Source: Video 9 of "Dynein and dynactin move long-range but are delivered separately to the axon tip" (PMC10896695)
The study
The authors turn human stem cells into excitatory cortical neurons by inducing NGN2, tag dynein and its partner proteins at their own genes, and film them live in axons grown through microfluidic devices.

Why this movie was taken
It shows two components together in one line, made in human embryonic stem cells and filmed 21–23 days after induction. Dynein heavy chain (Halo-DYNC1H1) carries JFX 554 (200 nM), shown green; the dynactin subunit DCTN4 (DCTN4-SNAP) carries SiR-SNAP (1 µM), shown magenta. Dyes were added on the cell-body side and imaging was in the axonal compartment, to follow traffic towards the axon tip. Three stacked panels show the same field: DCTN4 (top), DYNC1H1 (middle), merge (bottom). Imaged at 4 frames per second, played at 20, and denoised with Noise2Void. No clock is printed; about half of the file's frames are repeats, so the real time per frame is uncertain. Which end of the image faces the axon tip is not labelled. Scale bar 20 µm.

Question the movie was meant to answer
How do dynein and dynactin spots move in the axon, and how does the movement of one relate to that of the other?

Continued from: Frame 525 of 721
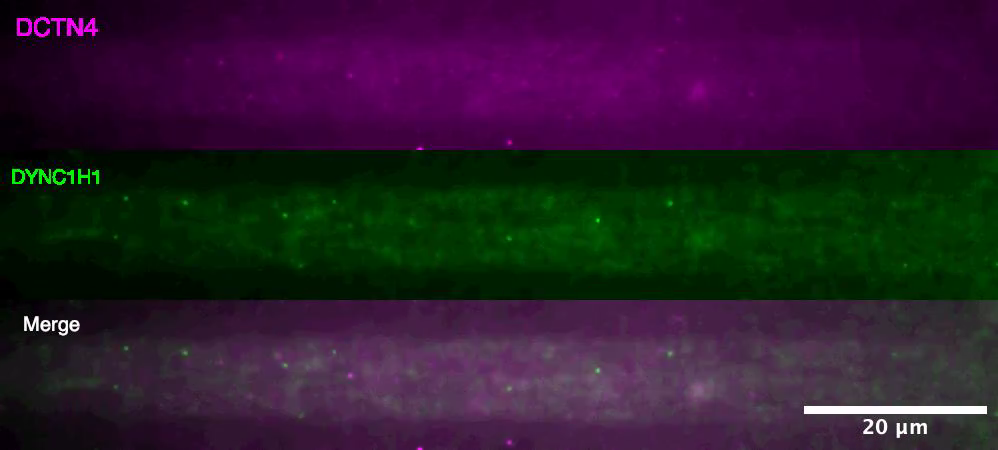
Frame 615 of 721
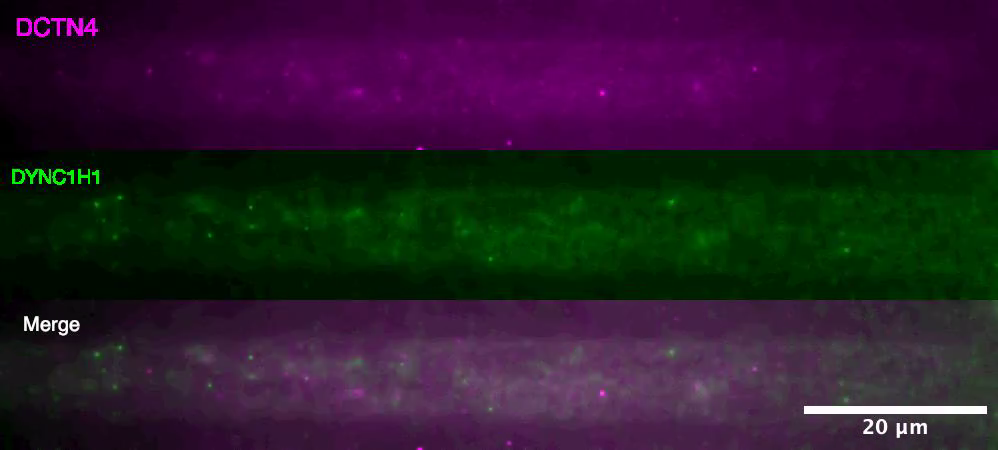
Dynactin comes to a long stop without detectable dynein. Upstream of mid-bundle, a compact DCTN4 patch appears partway through, its arrival untraced, and then holds within about 0.3 µm for 6 s. DYNC1H1 at that spot does not rise above the surrounding haze at the start of the stop or later; a faint dynein haze lies 1-2 µm ahead. Dynactin may be on an anchored organelle, with dynein absent or unlabelled.

Dynein's tethering elsewhere is long-lived. The DYNC1H1 spot near the bundle's edge keeps its place again, for about 28 s in all, and another further upstream holds for the last 7 s, both without DCTN4. A third, along the opposite edge, shifts less than 1 µm in about 3 s and then sits still.

The mobile fractions stay separate. Two DYNC1H1 spots dash about 16 and 10 µm in the common direction at 8-10 µm/s without clear DCTN4. DCTN4 without clear DYNC1H1 goes the same way more slowly: the brightest spot at the end has just advanced about 5-6 µm at roughly 2.5 µm/s. The difference does not depend on the exact timing, and suggests that the two proteins often use different carriers or motors.

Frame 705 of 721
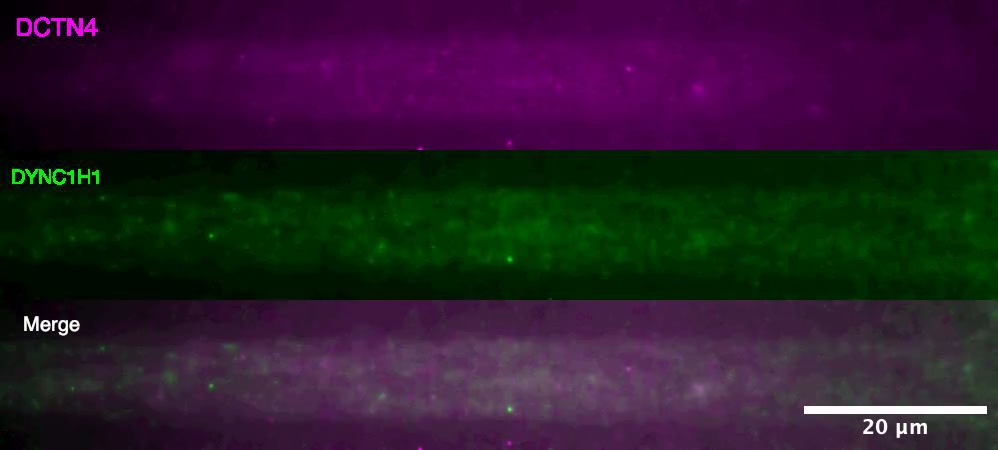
Dynein and dynactin can also share a very fast carrier. A compact spot with DYNC1H1 and DCTN4 together in most images runs about 18 µm in the common direction in 2 s. Fast travel is thus not reserved for dynein alone, although most fast DYNC1H1 runners are unpartnered, including one that covers 18 µm at 8 µm/s and one along the lower edge that covers about 11 µm at 6 µm/s. DCTN4 without dynein runs mostly at about 3 µm/s, one spot for 13 µm.

Dynein's long tethering is finite in its detectable form. The DYNC1H1 spot near the bundle's edge keeps its place for another 4 s, then dims and flickers at the same site, through partial bleaching, blinking or exchange. Another, well upstream, holds throughout, about 11 s, without clear DCTN4.

The paused DCTN4 patch stays put for about 8 s more without clear dynein and is then lost. Fading in place fits bleaching or focus loss as well as release, so a restart cannot be claimed.

At the end another bright DYNC1H1 spot appears along the lower edge, behind where the fast runner there had passed; it is a different particle, so nothing shows it moving backward.

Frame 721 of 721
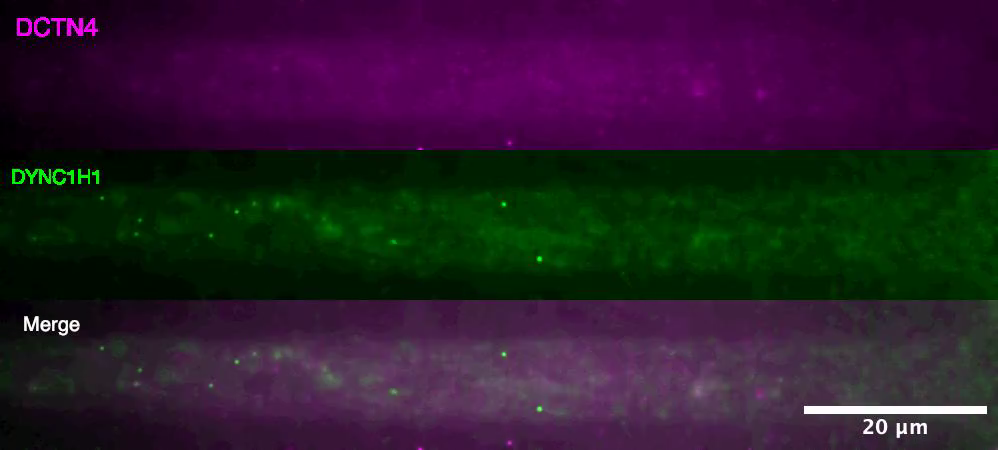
Dynein and dynactin still mostly travel the same way on separate carriers. The DYNC1H1 spot on the lower edge advances about 3.2 µm in the common direction in 2 s without clear DCTN4, mostly in two shifts of 1.2-1.5 µm with little progress between. Stop-and-go transport explains this better than loose tethering or diffusion. A broad DYNC1H1 patch upstream of mid-bundle may also cover about 8.5 µm in the last second, probably on an organelle, though its changing shape makes the match tentative. DCTN4 spots move the same way at about 3 µm/s without matching dynein before they are lost.

Two DYNC1H1 spots further upstream hold position, so tethered dynein persists beside the runners, and the broad patch stays anchored.

Overall, paired movement occurs but is not the rule. If this is outward delivery, kinesin probably carries the two components largely apart, although undetected partners remain possible.

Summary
Dynein must reach the axon tip before it can haul cargo back, and it needs dynactin for long runs. Here dye entered from the cell-body side, so labelled molecules probably came mainly from there. The movie holds 361 distinct images, about 90 s at the stated four per second; speeds below use that timing, and ratios do not depend on it.

Both proteins ran toward the broad patch from the first seconds. In roughly 60 runs that could be followed image by image, all went this way. DCTN4 usually moved near 3 µm/s (about nine-tenths of its runs), whereas about two-thirds of DYNC1H1 runs moved at 6-10 µm/s. One DCTN4 spot nevertheless covered over 50 µm at 10 µm/s (49-55 s). Most runners lacked a detectable partner. A co-labelled carrier ran, paused for 2 s and resumed (28-39 s).

Other dynein stayed fixed without clear dynactin, one spot for about 30 s in the second half, as if tethered. The broad patch kept both proteins throughout, probably as an anchored organelle or local accumulation. Overall traffic did not evidently slow or reverse. Exceptions were a dynein spot creeping back 1.5 µm over 8 s and a stopped dynactin spot that backed up at about 1.4 µm/s.

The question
Partly answered. Both proteins include fast, one-way runners and stationary spots. Much movement is separate: DYNC1H1 ran without clear DCTN4 (frames 23-43 and 303-339), and DCTN4 ran without clear DYNC1H1 (frames 293-345 and 391-435). Paths can cross without transfer (frames 17-29; a DCTN4 runner passing fixed dynein, frame 425). Shared movement also occurs, on about five carriers, best shown by the one that ran about 25 µm with a pause, both proteins aboard (frames 227-313), and by a fast one (frames 639-655).

The movie cannot give the true shared fraction or prove direct binding, because labelling is probably incomplete and the bundle crowded. The single direction fits outward delivery from the dye-loaded side, probably by kinesin, but the tip is unmarked. The fastest speeds exceed common axonal vesicle averages of 1-1.4 µm/s (PMC5132087), so absolute values need care.

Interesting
1. *Dynein returns to fixed sites.* One mid-bundle site lit up repeatedly from frame 1 to beyond 500, within about 0.2 µm. A site near the bundle's edge held dynein over frames 103-223, was empty for about 20 s, then held it again over frames 393-645. The gap favours fresh capture there over blinking. Confidence high for recurrence, moderate for recapture. Test: bleach a site and watch for recovery, with EB3 and organelle markers.

2. *Dynein usually outpaces dynactin.* DYNC1H1 runs were mostly over twice as fast as DCTN4 runs, suggesting different carriers or kinesins, although both proteins appear in both speed classes. Confidence moderate, because dim runs are missed. Test: image faster in single axons, compare many tracks, and deplete individual kinesins.

3. *Stops may be places where motors compete or meet.* A fast dynactin carrier stopped abruptly, then moved back about 1.7 µm, returned, and backed up over 4 µm with almost no detectable dynein (frames 145-275). Elsewhere a DCTN4 runner reached a paused dynein, which was lost at the next image (frames 515-517). Confidence moderate for the reversal, low for any exchange. Test: swap dyes, label cargo and a LIS1 or adaptor protein, and inhibit dynein acutely.

